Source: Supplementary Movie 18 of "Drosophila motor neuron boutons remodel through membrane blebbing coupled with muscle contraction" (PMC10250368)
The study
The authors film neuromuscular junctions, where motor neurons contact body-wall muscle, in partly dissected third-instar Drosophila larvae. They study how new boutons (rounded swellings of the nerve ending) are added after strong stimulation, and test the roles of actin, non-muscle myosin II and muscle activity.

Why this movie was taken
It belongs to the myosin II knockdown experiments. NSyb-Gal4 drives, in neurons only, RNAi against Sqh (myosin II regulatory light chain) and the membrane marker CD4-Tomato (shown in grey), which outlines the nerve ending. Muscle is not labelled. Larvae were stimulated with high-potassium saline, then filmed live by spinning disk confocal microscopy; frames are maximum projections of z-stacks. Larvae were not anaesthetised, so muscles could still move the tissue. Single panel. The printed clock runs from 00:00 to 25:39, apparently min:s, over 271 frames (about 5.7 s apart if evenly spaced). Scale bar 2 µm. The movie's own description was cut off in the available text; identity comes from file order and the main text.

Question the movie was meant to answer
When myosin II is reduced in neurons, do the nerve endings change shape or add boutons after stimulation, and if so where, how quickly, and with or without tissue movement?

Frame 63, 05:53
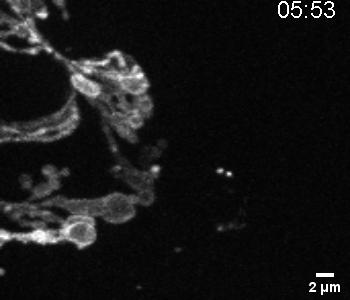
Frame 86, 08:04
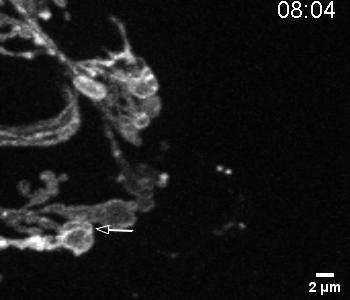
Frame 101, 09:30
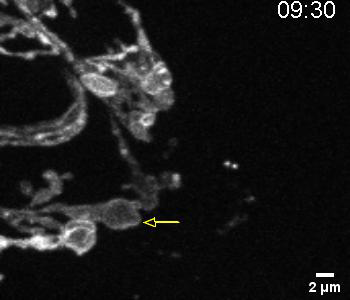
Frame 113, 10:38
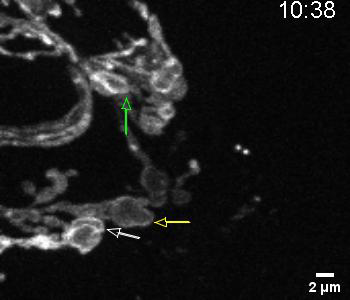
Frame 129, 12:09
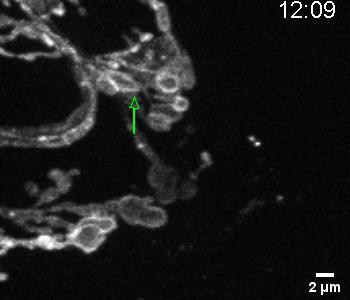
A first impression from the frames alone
The surroundings reverse direction, then move away from the arbor base by a distance comparable to early bud advance. Seen: the paired specks drift toward the arbor and down by nearly 3 µm up to about 05:53. They then reverse and move outward and up by roughly 11 µm by 16:54, while the brighter parent bouton moves only about 2 µm and the axon entry point barely moves. The lobe's outer edge follows the specks. The reversal comes before the lobe's thin process (07:36) and the main budding (from about 10:38). Between 08:04 and 13:12 the specks travel about 7 µm and the brighter bouton's leading tip about 8 µm, in broadly the same direction. My notes judged each interval separately and called this slow sliding of 1–2 µm, so they understated a large cumulative separation. Inference: slow stretching of the muscle surface or matrix, rather than twitches, may open space for the buds or pull them out. Later advance, after about 17:00, exceeds speck motion and needs another cause.

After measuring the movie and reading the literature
Surroundings slide away as nerve-ending buds extend
In one larva with reduced neuronal myosin II, specks beyond the nerve ending moved about 9 µm away from its base while buds formed; one thin process kept step with them for about four minutes, but the two tracked buds advanced in other directions and at other speeds.

Does tissue around a myosin II-depleted nerve ending slide away as it buds, and does that make the buds? The deciding tests (labelled muscle, depth data, blocked contraction, a second knockdown larva) cannot be run from these files, so cause stays untested.

The separation is real in this one movie. Against five landmarks at the arbor base, the speck pair travels 9.3 µm outward and upward between 05:53 and 16:54; the base moves 1.7 µm. The reader was right that short intervals hide a large total. Two details were wrong. The early drift 'toward the arbor' is whole-field: base 3.2 µm, specks 2.6 µm. So is the reversal near 07:00. Separation is 10% complete at 09:07 and half complete at frame 130, so it accompanies budding and does not clearly precede it.

The closest link is one thin process. In frames 113-158 its tip keeps a nearly constant offset from the specks, about 5.6 µm away, while the specks move 5.1 µm. Something may join them, or one layer may carry both. But at its start the tip moves sideways while the specks move up, it gains on them until frame 113, and it outruns them after 179. The speed correlation (0.93) is not specific: the neck (0.69-0.79) and parent bouton (0.35-0.64) correlate too. Towing is at best partial.

Both tracked buds (2 of 2) depart from the specks. Between 08:04 and 13:12 the specks go 5.5 µm at 49°, the bright bud 6.4 µm at 3°, the dim bud 4.6 µm at 15°. Bud advance exceeds speck motion from about 12:24, earlier than the reader thought. Two speck pulses coincide with bud pulses, so movement may help.

Elsewhere, 1 of 5 opened movies shows comparable displacement. In wild-type Movie 1 a detached sphere shifts about 10 µm relative to the terminal by 07:52, then stays within about 0.7 µm, yet the arrowed bud extends about 1.4 µm near 12:08-13:12. Movie 4 buds with arbor distances changing at most 1.7 µm, or 19%. Movies 2, 3 and 5 lack remote markers. Sliding therefore need not coincide with budding, at least in Movie 1.

Cautions: the doublet rotates 72°, another dot seems independent, and shed debris can move alone (PMC2724735).

The paper already links this movie's bouton threads to muscle contraction and proposes compression. What remains is a modest measurement in one larva. Next: label muscle and track it with bud tips, with and without contraction.

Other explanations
1. Muscle contraction compressing the terminal (authors' model). For: the paper reports budding with evident contractions here, and stretching or NASPM reduces bouton number; two speed pulses are shared by specks and buds. Against: the motion measured here is mostly slow and one-way; compression itself is not measured. Contributes to budding: about 45%; compatible with sliding.
2. Specks are loose debris or lie in another layer. For: about 72° rotation; another dot moves differently (visual); projection hides depth; neuronal debris can move on its own. Against: co-motion with the process tip in frames 113-158. About 30%.
3. The process grows actively and happens to keep pace. For: its different direction at onset and its excess after frame 179. Against: near-constant offset over 5 µm of travel. About 30%.
4. Stage drift. Explains the early drift and the reversal; not the separation, since the base moves only 1.7 µm. About 3% for the separation.
5. Tilt or focus change altering projected distances. No z data; base distances change from -13% to +2%. About 12%.
6. The ending pushes the surroundings outward. Against: specks move at 49°, buds at 3-15°. About 7%.
Percentages are judgements and overlap.

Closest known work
Nearest: PMC10250368 (opened): same movie; already links budding and bouton threads to muscle contraction and proposes compression. Left as new: the measured slow separation, its mismatch with bud direction and timing, and the four-minute co-motion of one process tip.
PMC2724735 (passages opened): neuron-derived debris and ghost boutons in live NMJs, one particle moving dramatically and not by specimen drift. Same: such specks can move on their own. Differs: no link to bud advance.
PMC6709223 (passages opened): activity-induced boutons, a filopodium-first pathway, growth after seizure activity; no displacement analysis in the passages returned.
The source's ref. 14 (new boutons mostly during muscle contraction) was not found in the searches and was not opened; cited through the source.

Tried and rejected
Affine prediction of speck motion from three distal landmarks: nearly collinear landmarks and a poor filament track; two of three intervals gave errors of 40-265 µm, and frames 140-179 still missed by 3.1 µm of 3.3 µm moved. Discarded; it gives no support for uniform stretch. Filament orientation before about frame 125: scrambled. Hub-bouton landmark (NCC 0.63): not used. Speed correlations over smooth trends: weak and not specific, since neck and parent bouton also correlate. Movie 1: the lower-sphere track jumped onto the terminal, and an earlier track was locked to the terminal at the start; the upper-sphere track was used, with NCC dipping to 0.80 and a wander of up to about 0.7 µm in frames 60-152. Bud-tip values there before about frame 80 are unreliable.

